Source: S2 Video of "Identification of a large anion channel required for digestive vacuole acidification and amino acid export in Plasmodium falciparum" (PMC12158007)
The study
The authors isolate digestive vacuoles (DVs), the acidic organelles in which the malaria parasite digests hemoglobin, and use patch-clamp to study transport across the DV membrane. Heme freed by digestion is stored in the DV as hemozoin crystals.

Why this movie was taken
The behaviour of hemozoin was used as an indicator of DV metabolic activity; this movie shows the DV inside an intact infected human erythrocyte, for comparison with isolated DVs. The parasite line is Dd2attB/CRT-GFP, with no drug treatment stated. Green is GFP fused to PfCRT, a protein of the DV membrane. Green fluorescence is overlaid on a greyscale transmitted-light image in a single panel. Methods describe live imaging on a Nikon AX confocal microscope with a 60x oil objective, at room temperature, 30 frames per second, with denoising; videos were magnified and trimmed. No clock is printed and playback speed relative to real time is not stated. Scale bar 5 µm.

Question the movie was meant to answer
What, if anything, do the DV and the hemozoin inside it do over time in a live, intact infected cell?

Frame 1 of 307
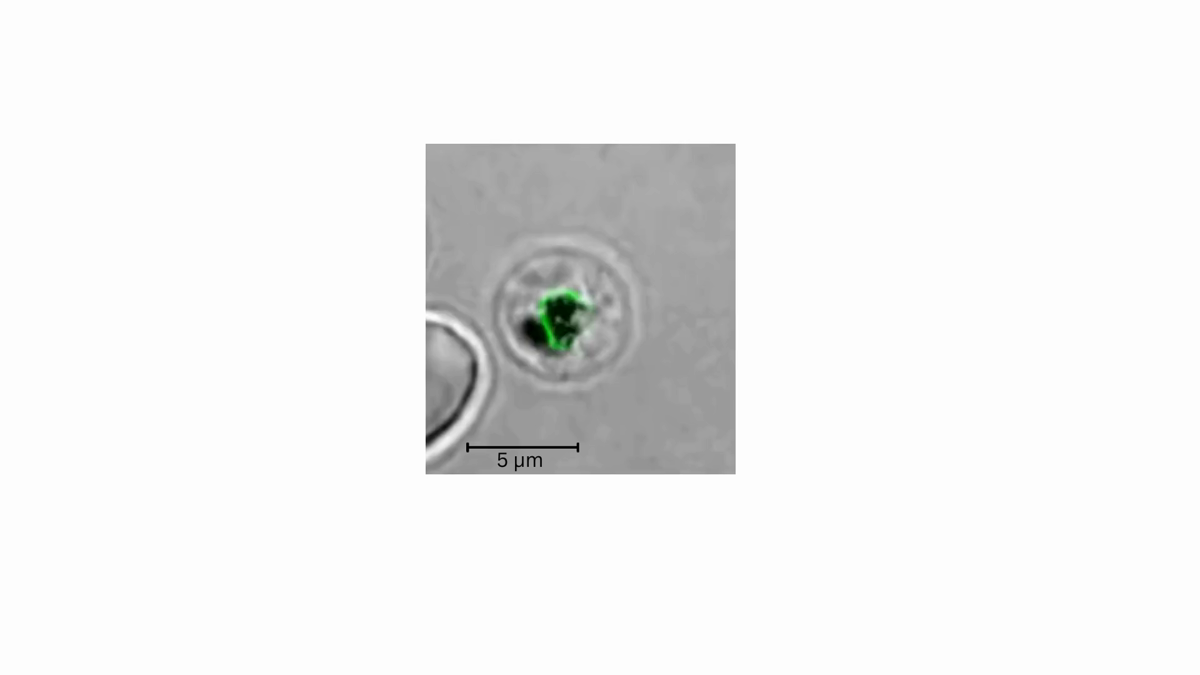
An intact red cell about 6 µm across holds a *P. falciparum* parasite whose digestive vacuole (DV) is packed with pigment. The parasite takes in host hemoglobin and delivers it to this acidic compartment. There, proteases cut the globin into peptides and release heme, which is toxic until it crystallizes as hemozoin. V-type proton pumps maintain the acidity, and PfCRT in the membrane is known from other work to export peptides (and, in Dd2-type mutant form, chloroquine).

PfCRT-GFP traces a DV roughly 2-3 µm across, its membrane clearest on one flank and fading on the opposite side, probably where it slopes out of the focal plane. The enclosed mass absorbs light strongly, as hemozoin does, and small lighter gaps suggest many crystals in fluid rather than one solid block. This much pigment, with granular material filling much of the host cell, suggests a mature trophozoite or later. A second, blurred dark body lies against the DV just outside the labelled membrane. It could be pigment in an out-of-focus lobe or from another parasite.

In other studies, hemozoin tumbles in living parasites and stops when they die, so the movie tests whether these crystals move inside an undisturbed cell. One frame cannot show this; it gives only their starting arrangement.

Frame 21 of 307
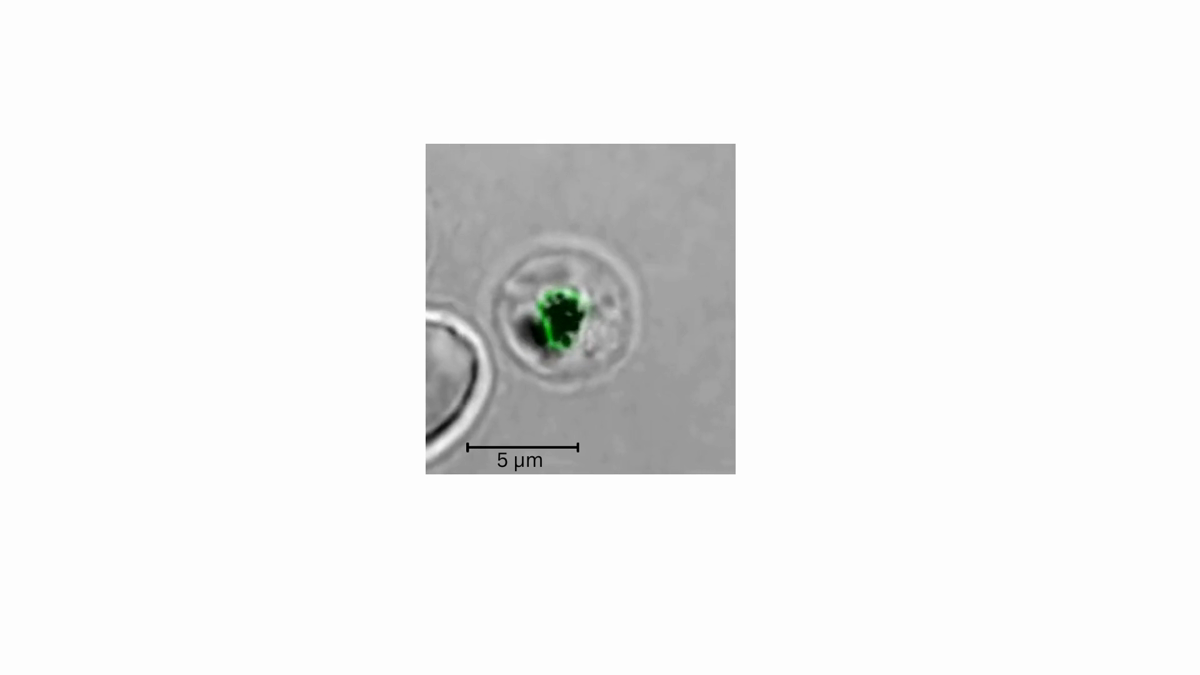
The hemozoin crystals are moving as loose particles inside a DV that keeps its place and outline. The light gaps between them open and close in new places every few frames. By now the central gaps have mostly filled, and separate rounded clumps line the upper margin and the base. The crystals therefore sit in fluid and are not fused or stuck to the membrane, which supports the first note's reading.

The PfCRT-GFP flank stays straight and the host cell does not drift, so the crystals are not just being carried along by the cell. The dark body outside the labelled membrane also stays put, and its blur hides any movement within it.

If playback is real time, this reshuffling takes under a second. Thermal jostling could contribute; metabolic drive is also possible, for instance chemical reactions at crystal surfaces, as proposed in other work. Irregular motion alone cannot separate these, and no digestion or crystal growth is visible here.

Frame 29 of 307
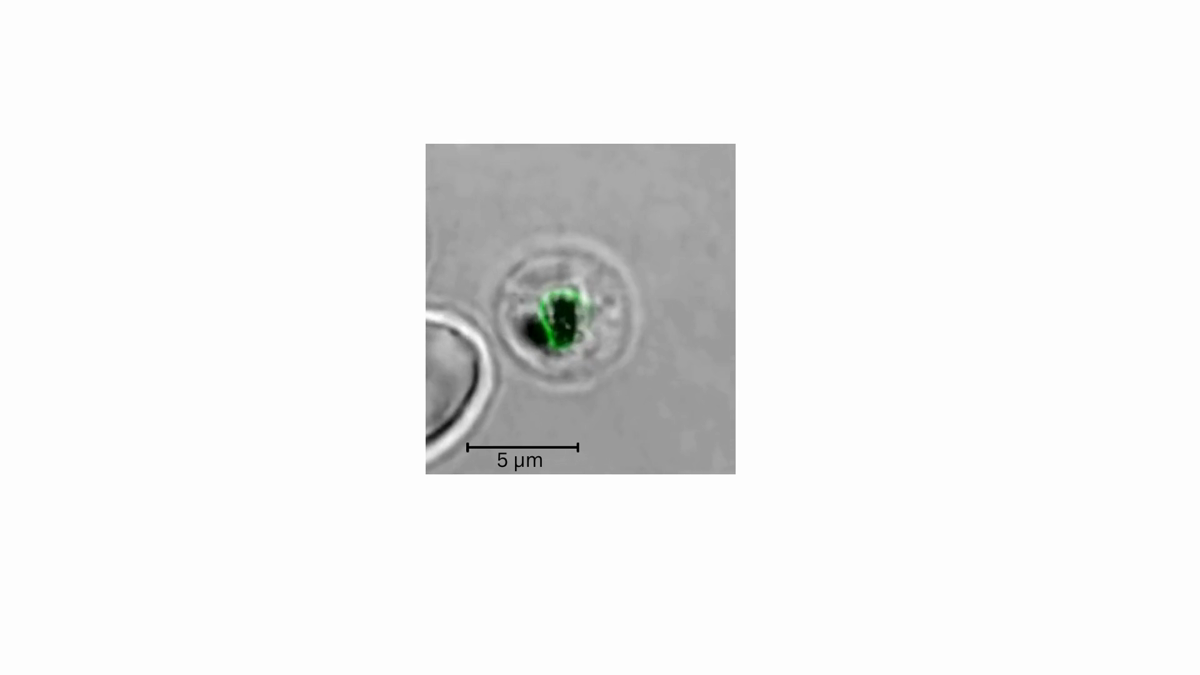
The hemozoin crystals keep rearranging, and they now expose part of the DV lumen that they covered before. The pigment first opens into a loose cluster with several bright gaps. It then draws into a narrower column, roughly 1.1 µm across instead of up to 1.8 µm, leaving a clear strip between itself and the upper part of the PfCRT-GFP flank. Most of that strip clears within about two frames, under 0.1 s if playback is real time. The flank and the arch at the top have barely moved, so the crystals have shifted away from a stationary membrane. This strengthens the view that they are free in fluid there.

Hemozoin would not dissolve this quickly, so the smaller dark area probably means that crystals have turned edge-on, stacked in depth or left focus. The opposite flank is too faintly labelled to rule out a small shape change on that side.

The pigment loosens and gathers without a steady direction, which argues against a sustained one-way flow but still does not separate thermal from metabolic drive.

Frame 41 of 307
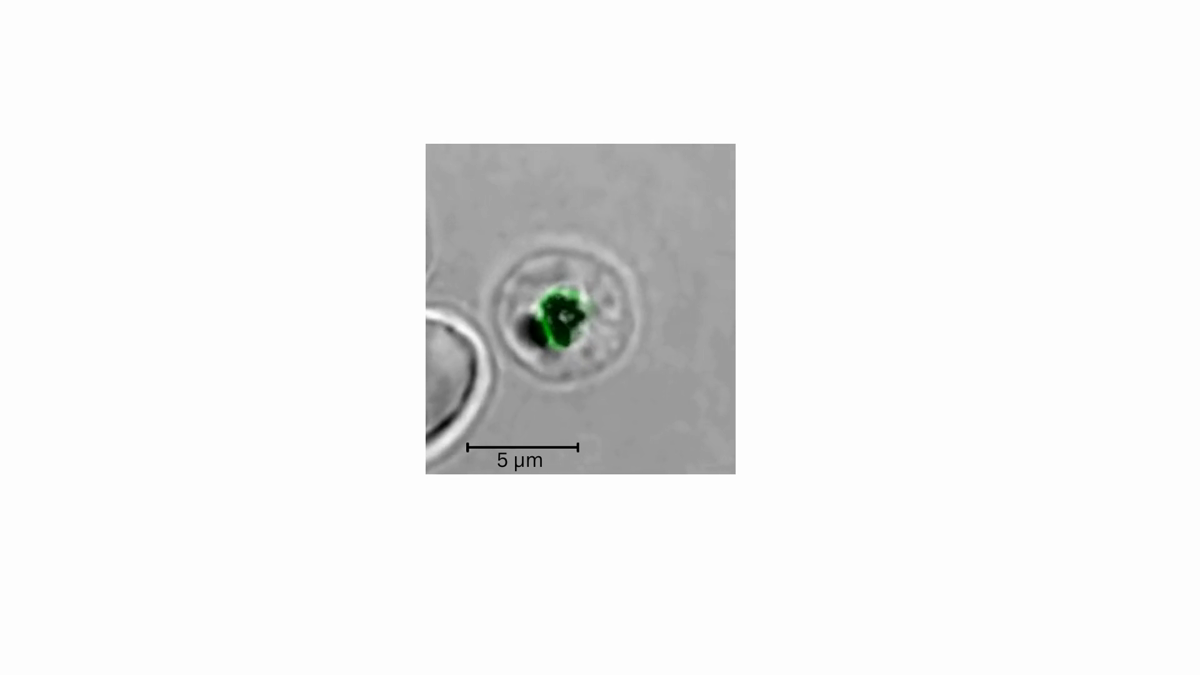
The hemozoin crystals have spread back across the DV, reversing the narrowing in the last note. The pigment is about 1.9 µm wide again in its upper half and covers the strip that had opened beside the PfCRT-GFP flank. That rapid return supports the view that crystals had turned or moved in depth, and had not dissolved. The host cell's rim stays equally sharp, so a focus change is unlikely to explain the difference.

The crystals did not simply slide back as a block. The mass split into separate lobes with fluid between them, and the gaps changed orientation before pigment surrounded one central opening. Clumps therefore move relative to one another, mostly in the wide upper part. The tapered base stays filled over this interval, but crystals had briefly cleared part of it earlier in the movie, so it is not a fixed plug.

The labelled flank holds its position, so the DV appears to confine the crystals without visibly squeezing them. Motion has continued without settling, but its energy source remains unresolved.

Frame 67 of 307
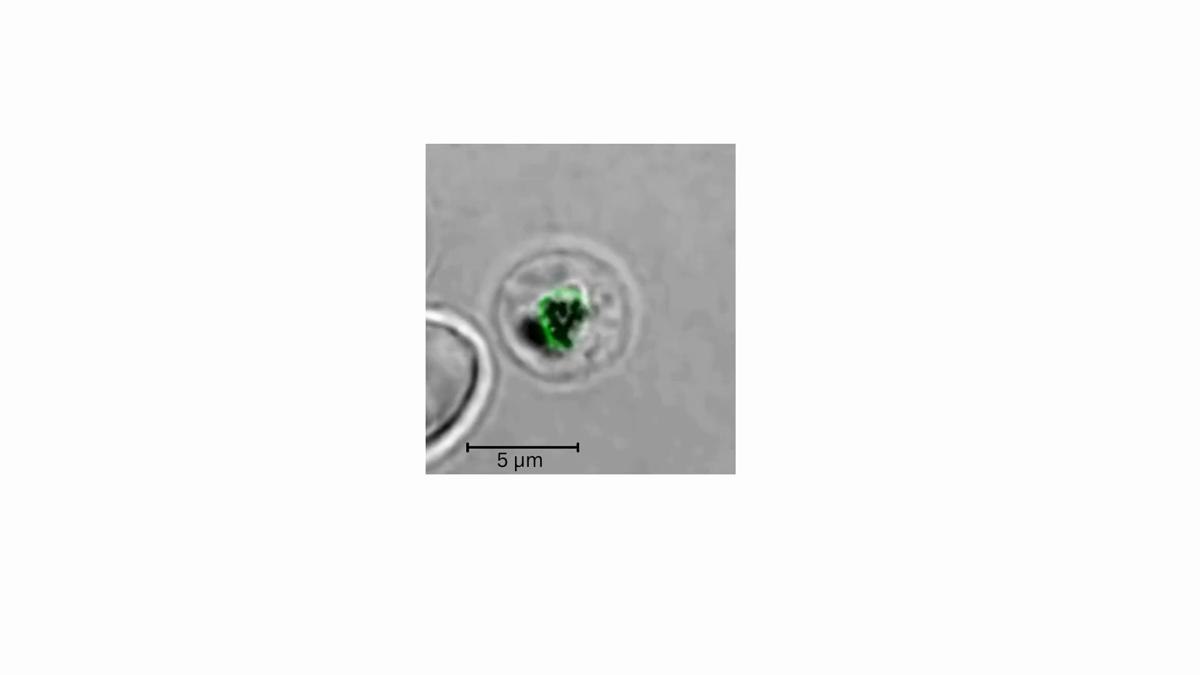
The hemozoin crystals keep tumbling, and the loosening again reaches the tapered base of the DV. About halfway through the interval crystals clear much of the base beside the PfCRT-GFP flank within one or two frames, then refill it. At the end small gaps open there once more along the flank, leaving a ragged lower edge.

Higher up, the single central opening closes, several scattered gaps replace it, and these give way to a V-shaped one. The pigment also draws back from the arch at the top, exposing a broader PfCRT-GFP crescent. That probably reflects less pigment covering the membrane rather than newly arrived PfCRT, since the flank stays straight and in place and the total PfCRT-GFP signal is slowly falling, as photobleaching would make it.

Crystals therefore seem mobile throughout the visible DV, with no sign of settling or of a steady circulation. Continued mixing fits a fluid lumen, where it could keep crystal surfaces exposed to newly released heme, but that benefit is a guess, and thermal motion could produce the same picture.

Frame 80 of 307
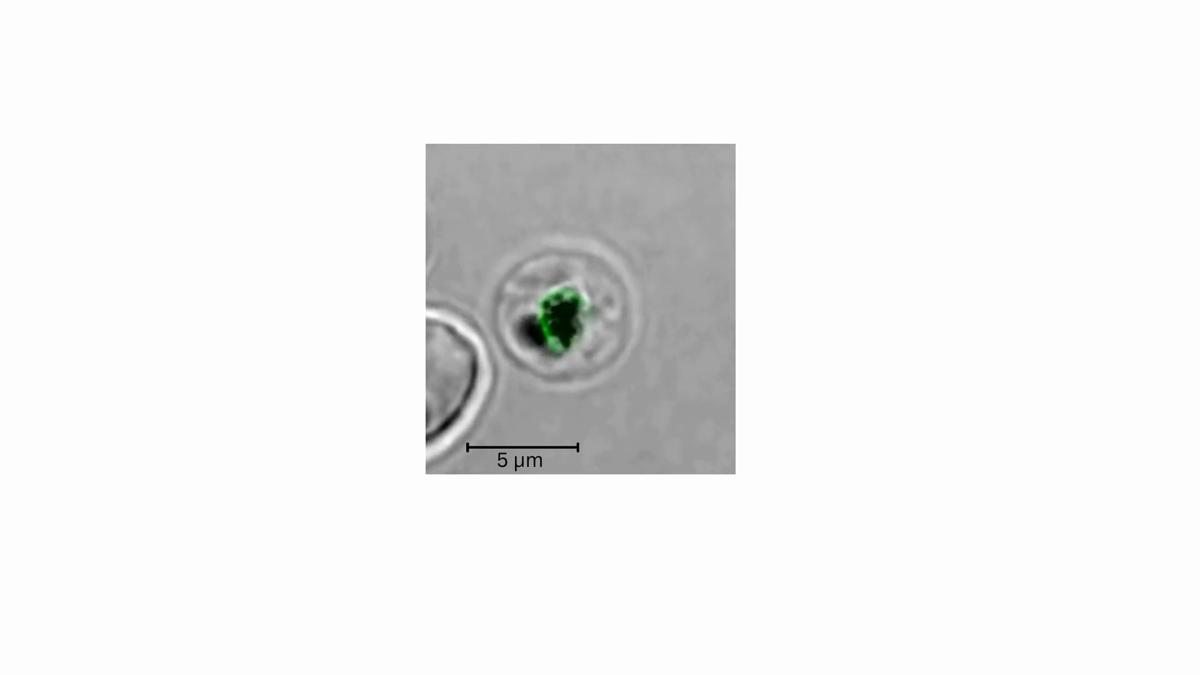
The hemozoin crystals alternate between clustering and dispersing, and end gathered in a dense central mass with fluid along part of the membrane. Pigment first rounds up in the upper DV, then opens into lobes and scatters around many small gaps. It closes in again after another brief loosening, so this clustering is probably transient rather than crystals fusing.

The final arrangement clears the corner of the base beside the PfCRT-GFP flank, where labelled membrane now curves around a pigment-free pocket. The lumen there extends beyond the crystals, so the narrow taper seen earlier partly reflects how they were stacked. A few small clumps remain separate near the arch.

The arrangement already differs greatly from one frame to the next, about 0.03 s if playback is real time. Crystals of *P. falciparum* have median lengths of about 0.3-0.55 µm (PMC11192761). By rough estimate, thermal motion in watery fluid could move such a crystal by a few tenths of a micrometre in that time, so speed alone does not demand metabolic drive. The labelled flank stays in place, giving no sign that DV contraction gathers the pigment.

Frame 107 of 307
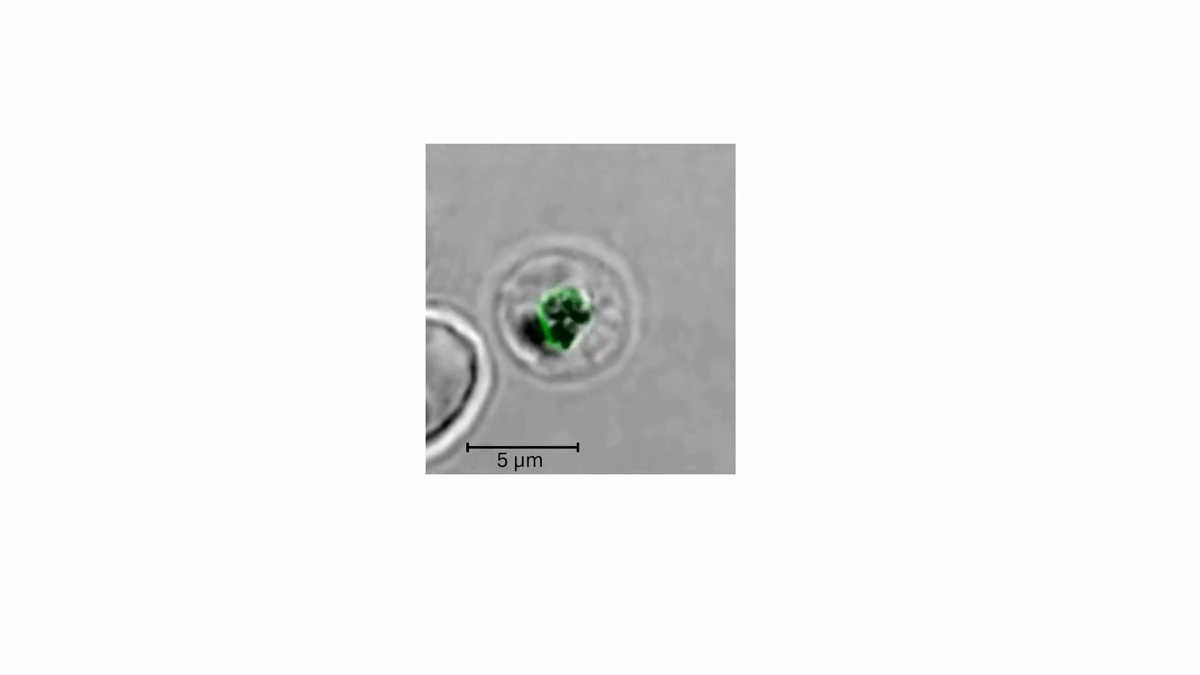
The dense hemozoin cluster comes apart again, confirming that it was a passing arrangement and that the crystals had not fused. Gaps open first in the upper half, then shift through the middle of the mass. The pigment ends as several lobes around a branched central opening, and crystals have refilled most of the pocket at the base.

The crystals also show how far the lumen extends on the weakly labelled side. Pigment reaches out there midway through the interval, draws back, and returns by the end, occupying a spot where only a faint PfCRT-GFP haze was visible before. That haze was probably DV membrane sloping out of focus, so the DV is likely wider than its bright outline suggested. A brief bulge on that side is also possible, although the opposite flank and the arch stay put.

This back-and-forth again looks like random exploration of a confined fluid space. Over about 0.9 s, if playback is real time, the motion shows no sign of slowing.

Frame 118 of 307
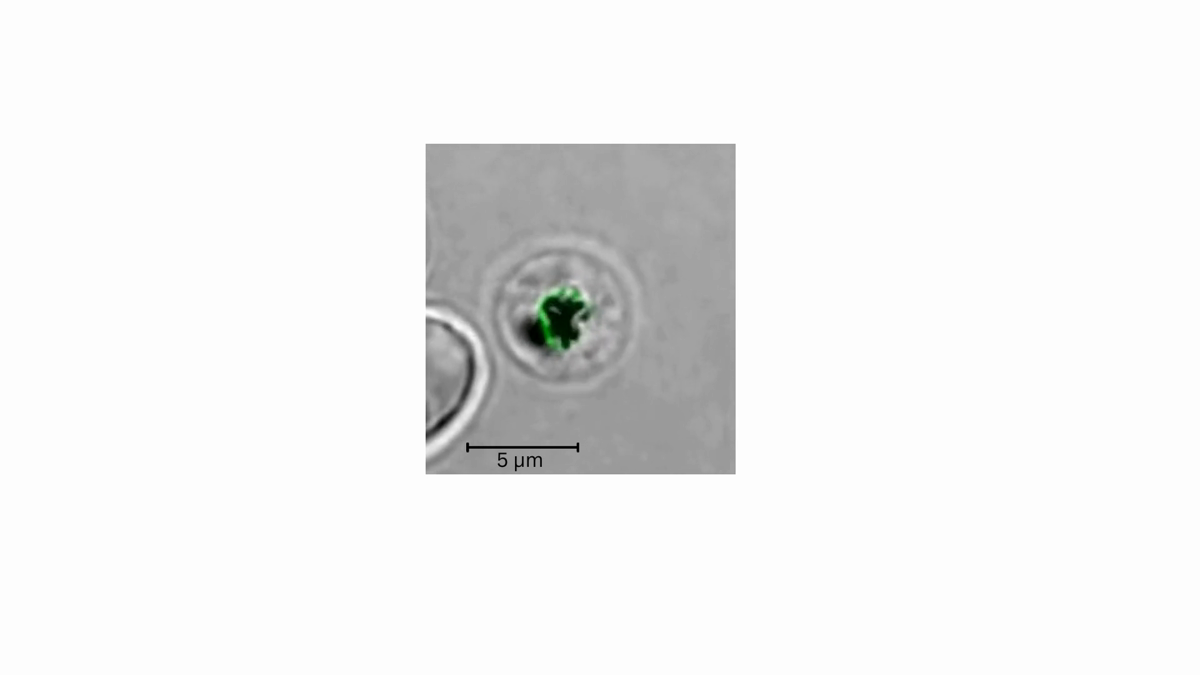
The hemozoin crystals gather into a dense cluster again, this time closer to the PfCRT-GFP flank than in the earlier gathering, when fluid separated them from part of it. The branched opening first breaks into small scattered gaps, which then mostly close. Next, a deep notch opens in the pigment on the weakly labelled side, leaving a small clump beyond it. A pocket beside the base also clears again, with a finger of crystals still reaching down next to it. Gathering in different places argues against a fixed anchor or a lasting attraction to one stretch of membrane.

The notch is probably fluid-filled lumen, because pigment and a faint PfCRT-GFP haze persist outside it, but a membrane infolding can't be excluded. No sharp labelled edge appears where pigment clears, so shading by crystals alone does not explain the weak signal there. The main flank holds its place, giving no sign that DV contraction drives the clustering.

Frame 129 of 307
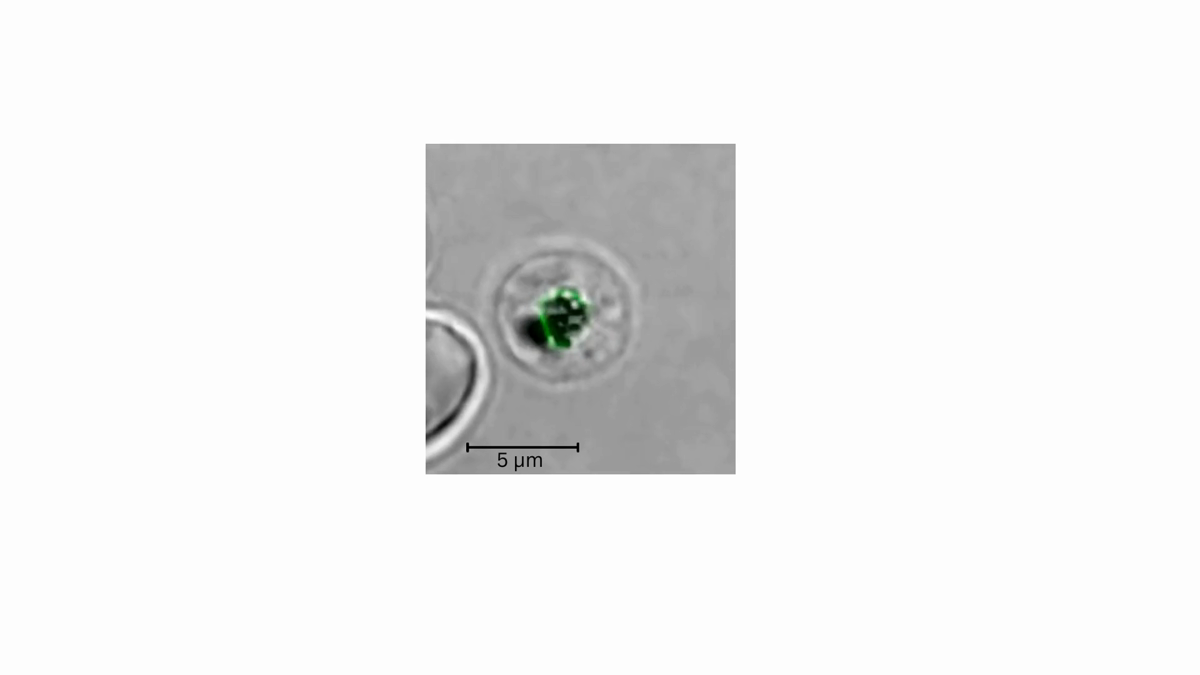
The hemozoin cluster loosens once more, and the way it does so helps explain the notch in the last note. Within a few frames the notch loses its shape. Pigment then juts out through that side of the DV and draws back, and by the end crystals separated by small gaps occupy the spot. No PfCRT-GFP edge travels with these changes, so the notch was most likely a fluid gap between crystals; a membrane infolding now looks less likely.

In the upper DV, narrow slits open between clumps, partly close, and reopen as a scatter of gaps running in a different direction. Their fairly straight sides would suit the brick-like crystals known from other work, though denoising could sharpen such edges. Pigment also refills the base pocket beside the main flank, while fluid reappears beneath the arch.

Different regions fill and empty at once, as independent tumbling would produce, rather than the whole DV expanding or contracting. The labelled flank stays in place, and the energy source remains unresolved.

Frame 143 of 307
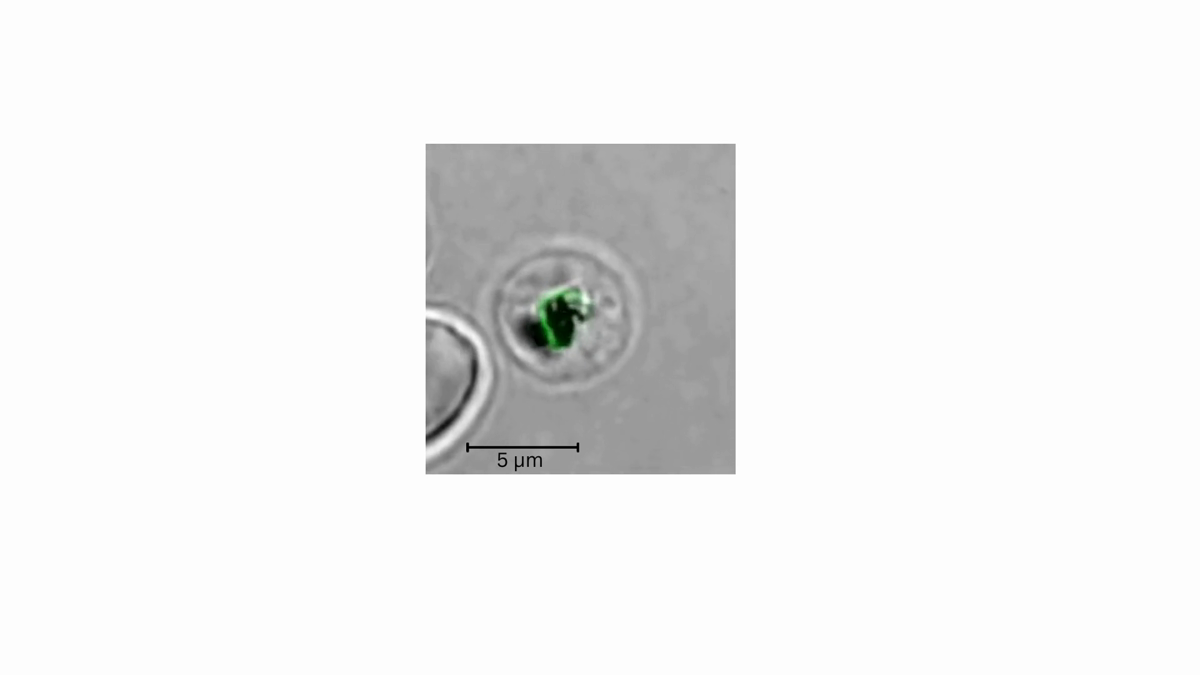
The hemozoin crystals crowd against the PfCRT-GFP flank again, after passing through several looser arrangements. A slanting slit opens and closes, then upright gaps appear in the middle and upper DV. Finally the pigment forms a dense column with a short, hooked arm reaching toward the weakly labelled side. Crystals that filled the space beneath that arm are gone, so they have probably joined the column or moved out of focus.

Pigment also clears the upper DV opposite the flank, where PfCRT-GFP now forms a broad patch. This is probably membrane sloping through the focal plane, no longer shaded by crystals.

The arch looks more angular, but mostly because pigment has withdrawn unevenly beneath it. The flank stays within about 0.05 µm of its usual position and the arch within about 0.1 µm, less than the image can resolve. The membrane therefore shows no measurable bowing, and nothing suggests that DV contraction gathers the crystals.

